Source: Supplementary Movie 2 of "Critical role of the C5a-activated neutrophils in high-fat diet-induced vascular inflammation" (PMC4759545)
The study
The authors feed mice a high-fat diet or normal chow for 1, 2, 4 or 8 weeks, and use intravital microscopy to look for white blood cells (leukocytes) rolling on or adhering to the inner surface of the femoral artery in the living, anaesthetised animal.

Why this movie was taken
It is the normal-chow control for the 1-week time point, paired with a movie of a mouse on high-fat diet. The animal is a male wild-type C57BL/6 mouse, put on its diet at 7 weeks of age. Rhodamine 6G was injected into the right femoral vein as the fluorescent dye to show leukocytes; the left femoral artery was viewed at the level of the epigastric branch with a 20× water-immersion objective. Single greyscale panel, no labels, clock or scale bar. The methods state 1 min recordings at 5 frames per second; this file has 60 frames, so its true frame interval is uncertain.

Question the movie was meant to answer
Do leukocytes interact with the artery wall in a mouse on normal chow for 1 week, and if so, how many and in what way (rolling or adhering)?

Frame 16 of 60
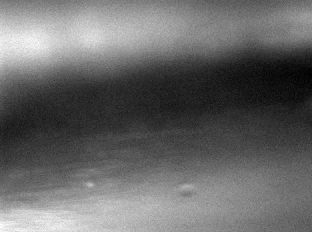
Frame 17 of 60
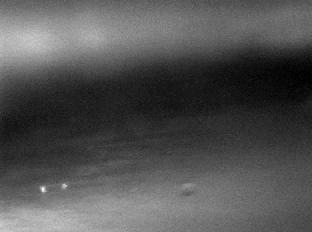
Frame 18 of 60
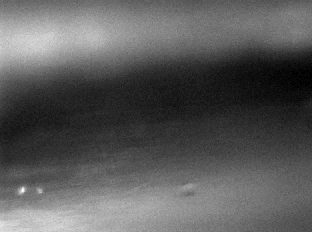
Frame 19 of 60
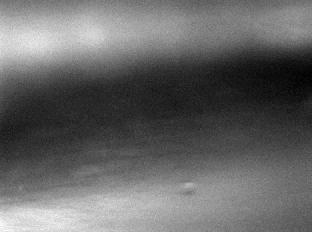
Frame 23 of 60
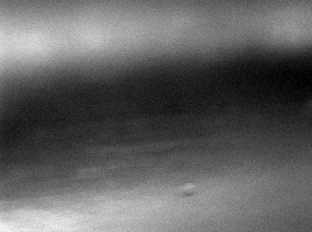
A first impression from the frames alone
A labelled cell may step along the wall once per frame, with the heartbeat as a possible clock. Seen: a compact body in frame 16, joined pairs in 17 and 18, and a faint speck in 19. The leading place in 17 nearly matches the trailing place in 18, and the leading place in 18 nearly matches the speck in 19. The leading member is brighter in both pairs. Inference: one cell dwells across the frame boundary and jumps once per exposure. If brightness reports dwell time, the jump falls early in each exposure and very early in 19. Known: anaesthetised mouse hearts beat several times per second, so at the nominal 5 frames per second a beat could last about one frame. The pauses could then be diastolic slowing near the wall and not selectin tethers. Pulse phase would also be sampled poorly, which could hide wall distension. The faint third patch in frame 60 does not fit one step per exposure easily.

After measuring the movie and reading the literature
White blood cell hops along artery wall
In one mouse on normal food, a stained white blood cell probably moved along the artery wall in three or so hops of about 15 micrometres with pauses between them, but what makes it pause is untested and the movies do not show that the heartbeat sets the timing.

What these movies cannot test comes first: there is no selectin block, bead control, ECG, flow measurement or certain frame interval, so why the cell pauses is untested.

The first reader saw a compact bright body move along the artery wall as a single patch, then two pairs, then a faint speck. That sequence is in the pixels. The patch lies at x=89 in frame 16, at 64 and 43 in frame 17, at 39 and 22 in frame 18, and a weak speck (4.5 SD) lies at 20 in frame 19. The leading place returns as the next trailing place in 2 of 3 links, 2-4 pixels downstream; the link from frame 16 to 17 does not carry over.

Camera artefacts do not explain it. Noise is normal and uncorrelated between neighbours, even and odd rows carry equal light, and the wall body neither doubles nor moves by a pixel between the paired frames.

One cell is a better account than two, though shape cannot separate them. Two cells would need a spacing that happens to equal their step, with a partner missing before and almost missing after. Light joins the patches. Carry-over recurs in frames 21-22, and in movie 1 in 4 of 7 pairs against 0.11 expected from shuffled frames. Three of those 7 fail, and several leads in the present movie also have no successor. Movie 1 displacements are spread and not split into holds and jumps, so hopping is not general. Three other movies give high counts, but stationary cells inflate them.

Using the figure's 50 micrometre bar, net speed is about 120 micrometres per second if frames are 0.2 s apart (inference). Free near-wall cells in an artery should be much faster, and lumen streaks show faster flow. Rolling with brief holds is therefore likelier than free drift slowing in diastole, but this is inference.

A heartbeat clock is not supported. In movie 5, cells hopping in one frame did not share a phase (16 comparisons), and no movie reached significance. Frame 60 implies a pause of about a third of an exposure, against about 0.9 for the pause shared by frames 17 and 18. Brightness is a poor dwell measure, so pacing is not excluded either.

The paper counts rolling but, in the passages read, says nothing of hops, pairs or cardiac timing. Its Fig. 1a puts 1-week chow near zero, and its supplement says cells in Movie 1 did not interact. The nearest paper opened, PMC4732655, uses the same preparation without describing stepping. Jerky rolling is a known kind of behaviour. The practical point is modest: one cell can look like two at this exposure.

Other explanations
(1) Two cells travelling together, about 17%. For: brighter one ahead in 2 of 2 frames; shapes correlate 0.90-0.94 in every pairing, so shape cannot exclude it; the 16-to-17 link does not carry over. Against: spacing would have to equal step size by chance, a partner missing in 16 and nearly absent in 19, repeats in movie 1. (2) Heartbeat as clock, about 12%. For: adjacent frames have similar light shares in movie 1 (p=0.095, n=2 comparisons), movie 3 (p=0.25, n=2) and movie 13 (p=0.067, n=10), none significant. Against: movie 5, cells in one frame do not share phase (16 comparisons, 0.268 against null 0.215), nor lags 1-3; movie 13 lag 0 is at null (n=3); frame 60 shares 0.56/0.32/0.12 imply a middle hold near a third of an exposure, against about 0.9 for the 43-40 hold. Brightness is a poor dwell clock: one presumed cell changes about fourfold between frames 9 and 10. So the test is weak in both directions. (3) Free near-wall flow slowed in diastole, no tether, about 15%: too slow on average unless flow was low, which was not measured. (4) Double exposure, blending, interlacing or wall motion, about 2%: against it are noise, row and wall-body checks.

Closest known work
Nearest opened: PMC4732655 (opened): rhodamine 6G leukocytes in mouse femoral artery, same microscope model, 5 frames/s; rolling is counted as passing a reference line and adherence as no movement for 3 s or more. Same: preparation, rolling cells. Differs: no stepping, paired patches or cardiac timing in passages read. Left as new: only the description of stop-and-go motion seen as pairs within one exposure. PMC4759545 (source, opened): counts rolling and adherent cells, no stepping. PMC3098847 (opened in part): femoral artery recruitment after fat transplant; nothing on stepping found. PMC4928115 (abstract only): neutrophils on P-selectin make forward microjumps when a tether breaks; same kind of jerky rolling, but in vitro; a lead, not a test. PMC7010807 (abstract only): leukocytes in the beating heart; different vessel.

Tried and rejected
Blended or duplicated frames. Interlacing. Wall motion by body tracking (noisy by up to about 2 px in some frames, and the 23 px value in frame 54 is a registration failure). Patch shape to tell one cell from two: uninformative. Shared phase as a clock test: no synchrony in movie 5 (16 same-frame comparisons), too few pairs in movies 1, 2 and 3, not significant in movie 13. Vertical wall shift as a heart clock: slow drift in some movies, not usable. Carry-over counts in movies 3, 5 and 13 include stationary cells and were not recomputed without them. In this movie's automatic count the frame 21 event enters twice, so its 3 carry-overs are 2 distinct events. Searches on arterial rolling and pulsatile flow returned little of relevance.

